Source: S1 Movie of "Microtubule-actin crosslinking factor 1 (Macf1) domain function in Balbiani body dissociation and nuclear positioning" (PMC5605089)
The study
The authors work on young (stage I) zebrafish oocytes. They study the Balbiani body, a large granule of RNA, protein and organelles, and the position of the oocyte nucleus, and test what the cytoskeleton and the linker protein Macf1a do in each, using drugs, mutants and genome editing.

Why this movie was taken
It is the solvent control for a microtubule-drug (nocodazole) experiment. Pieces of ovary from Tg(ef1a:dclk-GFP) fish were embedded in low-melt agarose, kept in culture medium with DMSO only, and imaged live. Dclk-GFP decorates microtubules (green); no other marker is shown. Single panel; the label N marks the nucleus and DMSO the treatment. The printed clock runs from 0 to 140 min over 8 frames; imaging began no more than 15-20 min after DMSO was added. No scale bar is visible in the frames seen and the scale is not given for this movie.

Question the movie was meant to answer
How are microtubules distributed in a live oocyte without drug, and does their distribution, or the position of the nucleus, change during the recording?

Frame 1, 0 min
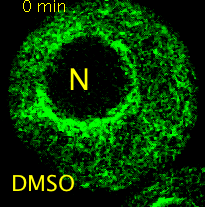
This is a stage I zebrafish oocyte, arrested in meiotic prophase, with a large nucleus (germinal vesicle) inside a cytoplasm filled with microtubules. At this stage the Balbiani body gathers RNAs, proteins and mitochondria beside the nucleus; from other work, it later moves to the cortex and disassembles there, marking the vegetal pole. Macf1a can bind both actin and microtubules, and mutants lacking it have an enlarged Balbiani body and a misplaced nucleus [PMC2924321], so the question is which filaments hold the nucleus in place. This oocyte receives only solvent, giving the baseline for nocodazole, which depolymerises microtubules.

At the start the network is intact. Dclk-GFP forms a mesh of short, variously oriented segments from the nuclear envelope to the cortex, with no obvious single organising centre, as reported for stable microtubules in fixed stage I oocytes [PMC2924321], while the nucleus excludes it. Microtubules are densest around the nucleus, but unevenly: a thick band hugs one side, a smaller patch lies nearly opposite, and the envelope between is more thinly covered. A neighbouring oocyte shows a similar bright arc, probably also perinuclear. Such a cage could anchor or cushion the nucleus, though its presence alone doesn't show that. The nucleus sits off-centre in this section, by about an eighth to a sixth of the cell's diameter. The Balbiani body is unlabelled here, but the study's mitochondrial recording of a solvent-treated oocyte matches this one in outline, neighbour and drift. It puts the body in the broad cytoplasm, beyond the corner where the thin envelope coverage meets one arm of the band.

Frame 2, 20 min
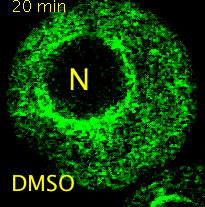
The oocyte keeps its microtubule architecture, and part of the fine mesh within it also outlasts the 20 min gap. Dclk-GFP still marks the thick band along one side of the nucleus and the smaller patch nearly opposite, and fills the cytoplasm out to the cortex. Many individual segments can no longer be matched, but the mesh is not scrambled: its fine pattern still correlates with the first frame at about 0.4. Microtubules in other cells grow and shrink over seconds to minutes, so turnover could explain some of the mismatch, and single-frame noise probably explains much of the rest. Bulk streaming is unlikely, because the mitochondrial network in the matching recording holds its place (correlation about 0.9).

A new local feature appears just outside the thick band, where a small dense cluster of Dclk-GFP now stands out from what was ordinary mesh. Microtubules may have grown or bundled there.

The nucleus holds its off-centre position. Its profile is about 9% smaller in area, and coverage has thickened a little along the side facing the broadest cytoplasm, while a thin microtubule line is clearer along the envelope near the closest cortex. A small shift in the optical section probably explains part of this. Solvent has caused no visible microtubule loss so far.

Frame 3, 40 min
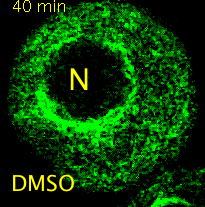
The oocyte is holding its perinuclear microtubule cage in place, with small local changes in how thickly it is covered. The thick Dclk-GFP band still hugs the same side of the nucleus and now looks more continuous along one arm. The patch nearly opposite is less compact and runs into a beaded line along the envelope facing the broad cytoplasm. That coverage had thickened a little at 20 min and has now thinned again, so the line is a real but variable part of the cage. The cluster outside the band is still there.

The band and cluster could contain longer-lived, stabilised microtubules, or polymer constantly renewed at the same site. Dclk-GFP shows where microtubules are, not how old they are, and the marker may itself contribute: in zebrafish embryos, excess Dclk2-GFP reorganises the yolk microtubules into asters, as the stabiliser taxol does [PMC8904445].

The nucleus remains off-centre, with only slight changes in its outline and no sustained displacement. Forty minutes into imaging, solvent has caused neither microtubule loss nor nuclear movement.

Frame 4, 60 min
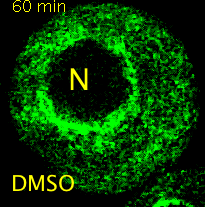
The oocyte still keeps its perinuclear microtubule cage while its local density shifts. The thick Dclk-GFP band stays on the same side of the nucleus, and its arm toward the broad cytoplasm now looks more evenly filled. The beaded line along the envelope persists for another 20 min, which supports reading it as a real part of the cage. The small cluster just outside the thick band is in the same place and brighter than at 40 min, so microtubules are probably being added or bundled at a site that lasts.

Where the nucleus lies close to the cortex, Dclk-GFP now forms a denser patch against the envelope, about a tenth brighter than 20 min ago and spreading a little into the cytoplasm. Local polymer growth, bundling or movement of existing microtubules could produce this. A large focus shift is unlikely, since the nuclear profile is nearly unchanged in size and the mitochondrial network in the matching recording holds its pattern.

The nucleus keeps its off-centre position. Persistent cage and steady nucleus go together here, but without perturbation this doesn't show that one holds the other.

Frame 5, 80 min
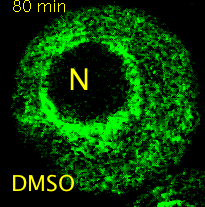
The oocyte's perinuclear cage now reads as a more continuous shell. On the side facing the broad cytoplasm, Dclk-GFP has thickened from a beaded line into a fuller strip, by roughly a third, and nearly meets the arm of the thick band. The patch beside the nearby cortex includes streaks running along the envelope, and the thinly covered stretch between it and the band is easier to trace. Microtubules are probably accumulating or bundling along the nuclear surface, by local growth or capture of filaments from the nearby mesh. The cytoplasm farther out changes little in brightness, so a general gain in signal does not explain the thickening. The nuclear profile keeps its size and the mitochondrial network in the matching recording its pattern, which makes a different optical section a weak explanation.

The small cluster outside the thick band persists and stays linked to it. The nucleus stays off-centre, with no clear movement relative to the cortex. After 80 min, solvent still leaves the cage and the nuclear position intact.

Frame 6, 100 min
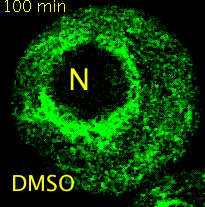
The oocyte keeps its perinuclear microtubule cage, and the thickening seen at 80 min is largely retained. The strip facing the broad cytoplasm has the same average width, thinning in its middle stretch, where two small round gaps open, but not elsewhere. Where the strip meets the thick band, the small gap has filled, so Dclk-GFP now runs almost unbroken around that corner. On the opposite side the streaks near the close cortex have loosened into a coarser patch, and the thin coverage between patch and band has weakened. Local gains and losses therefore sit on top of a cage that has not fallen back to its earlier density.

Just outside the filled corner, on the way to the Balbiani body, the mesh has thinned by about a fifth. Microtubules could have been drawn toward the envelope or lost, and this frame can't tell which.

The thick band has a more ragged inner edge, and the nuclear profile is about 10% smaller in area. The mitochondrial network in the matching recording also changes most at this step, so a slightly different section through the curved envelope probably contributes. The cluster just outside the band persists.

The nucleus stays off-centre, without clear displacement, so solvent still causes neither microtubule loss nor nuclear movement.

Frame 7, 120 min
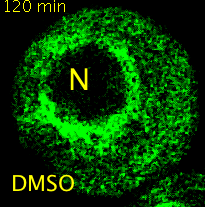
The oocyte adds to its perinuclear cage without changing its overall layout. The strip facing the broad cytoplasm has broadened by about a third since 100 min, to more than twice its width at the start, and still joins the thick band. With the earlier thickening retained at 100 min, this supports net accumulation of microtubules on that side, with local ups and downs. Microtubules could be growing or bundling at the envelope, or being captured there; the cytoplasm farther out has not brightened enough to explain it.

Small round gaps interrupt the strip. Two of them were already in the same places at 100 min, so they are unlikely to be noise in a single frame. Vesicles or other organelles may displace microtubules there, but the matching mitochondrial recording shows no mitochondria filling them.

The thick band is as dense as before, and the cluster outside it is unchanged. The thin stretch between the band and the patch near the close cortex remains weakly covered, so the cage is not a complete ring.

The nucleus remains off-centre without clear displacement. Two hours into imaging, solvent has not dismantled the cage or moved the nucleus.

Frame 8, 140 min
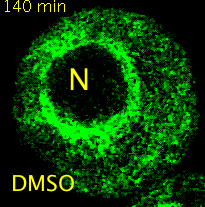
The oocyte ends the recording with its perinuclear microtubule cage intact and, in this section, closer to a complete ring than before. Dclk-GFP again runs along much of the sparse envelope between the thick band and the patch near the close cortex, leaving only short thin stretches, and that patch has itself become denser. The strip facing the broad cytoplasm keeps nearly all the width it had gained by 120 min. Local polymer growth or bundling could do this, but the nuclear edge is also sharper and smoother, so a section crossing the envelope more squarely may contribute.

The thick band and the cluster beside it are essentially unchanged. One round gap in the strip is still in the place it held at 100 and 120 min, which favours a lasting obstacle such as an organelle over noise, though nothing here identifies it.

Over 140 min in solvent, Dclk-GFP around the nucleus rises by about a quarter while the cytoplasm farther out stays about level. The oocyte therefore seems to enrich microtubules at the envelope within a stable layout, although a somewhat smaller nuclear profile accounts for part of the rise.

The nucleus is still off-centre, without clear displacement. Whether microtubules hold it there needs the nocodazole comparison.

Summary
The young oocyte surrounds its nucleus with a dense microtubule cage that grades into a cytoplasmic mesh reaching the cortex. From 0 to 140 min, Dclk-GFP marks a thick band on one side of the nucleus, a smaller patch nearly opposite, and thinner coverage between them. The layout stays put while the cage fills in. Along the envelope facing the broad cytoplasm, a beaded line becomes a fuller strip by 80 min, holds its average width at 100 min and broadens further by 120 min, to more than twice its starting width. At 140 min the cage is closest to a complete ring. Dclk-GFP around the nucleus rises by about a quarter, while the cytoplasm farther out stays about level; a somewhat smaller nuclear profile explains part of that rise. Part of the fine mesh also persists: its pattern correlates at about 0.4 after 20 min and still about 0.27 after 140 min. The cell drifts slightly in the field and the nucleus travels with it, keeping its off-centre position. The cage may support or anchor the nucleus, but nothing in this movie tests that.

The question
The movie answers this clearly for overall layout and nuclear position in this section, and partly for finer change. Microtubules fill the cytoplasm and concentrate unevenly around the nucleus in every frame, without general loss. The nucleus keeps its place relative to the cortex once whole-cell drift is discounted. The mitochondrial recording of what is evidently the same oocyte adds a second landmark: the distance from nucleus to Balbiani body stays within about 2%. Perinuclear coverage does change, mostly as a gain. Small section shifts are likely at 20 and 100 min but do not readily explain a doubling of the strip. In the companion nocodazole oocyte, the filamentous mesh fades into diffuse signal, mostly over the first hour, yet the nucleus is not displaced afterwards. Intact microtubules therefore do not seem necessary to hold it over about two hours. One oocyte in one plane per condition cannot reveal movement in depth or typical variation, and the role of actin requires other experiments.

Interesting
First, the cage is lopsided throughout, and its thickest band does not face the Balbiani body. The matching mitochondrial recording puts that body in the broad cytoplasm, beyond the corner between strip and band, and already nearer the cortex than the nucleus. The sparser cytoplasm outside the middle of the band is therefore not the Balbiani body. The asymmetry might still reflect oocyte polarity, with low confidence. Imaging Dclk-GFP with Buc protein in whole volumes of several oocytes would test it.

Second, perinuclear coverage is fuller at 140 than at 0 min, and the gain builds up over the recording. The oocyte may be recruiting microtubules to the envelope, or culture, the stabilising marker or a changing section may contribute. Confidence is moderate that it happens here and low on its cause. Z-stacks of several oocytes, with EB protein comets to follow growing ends, could separate these.

Third, a cluster beside the thick band appears between 0 and 20 min and then lasts to the end. It could be a stable bundle or a site of repeated growth. Persistence is clear, its cause unknown. Excess Dclk2-GFP can induce asters in zebrafish embryos [PMC8904445], so a marker effect is possible. Photobleaching would measure exchange, though Dclk-GFP may itself unbind; photoconvertible tubulin and acetylated-tubulin staining would help.

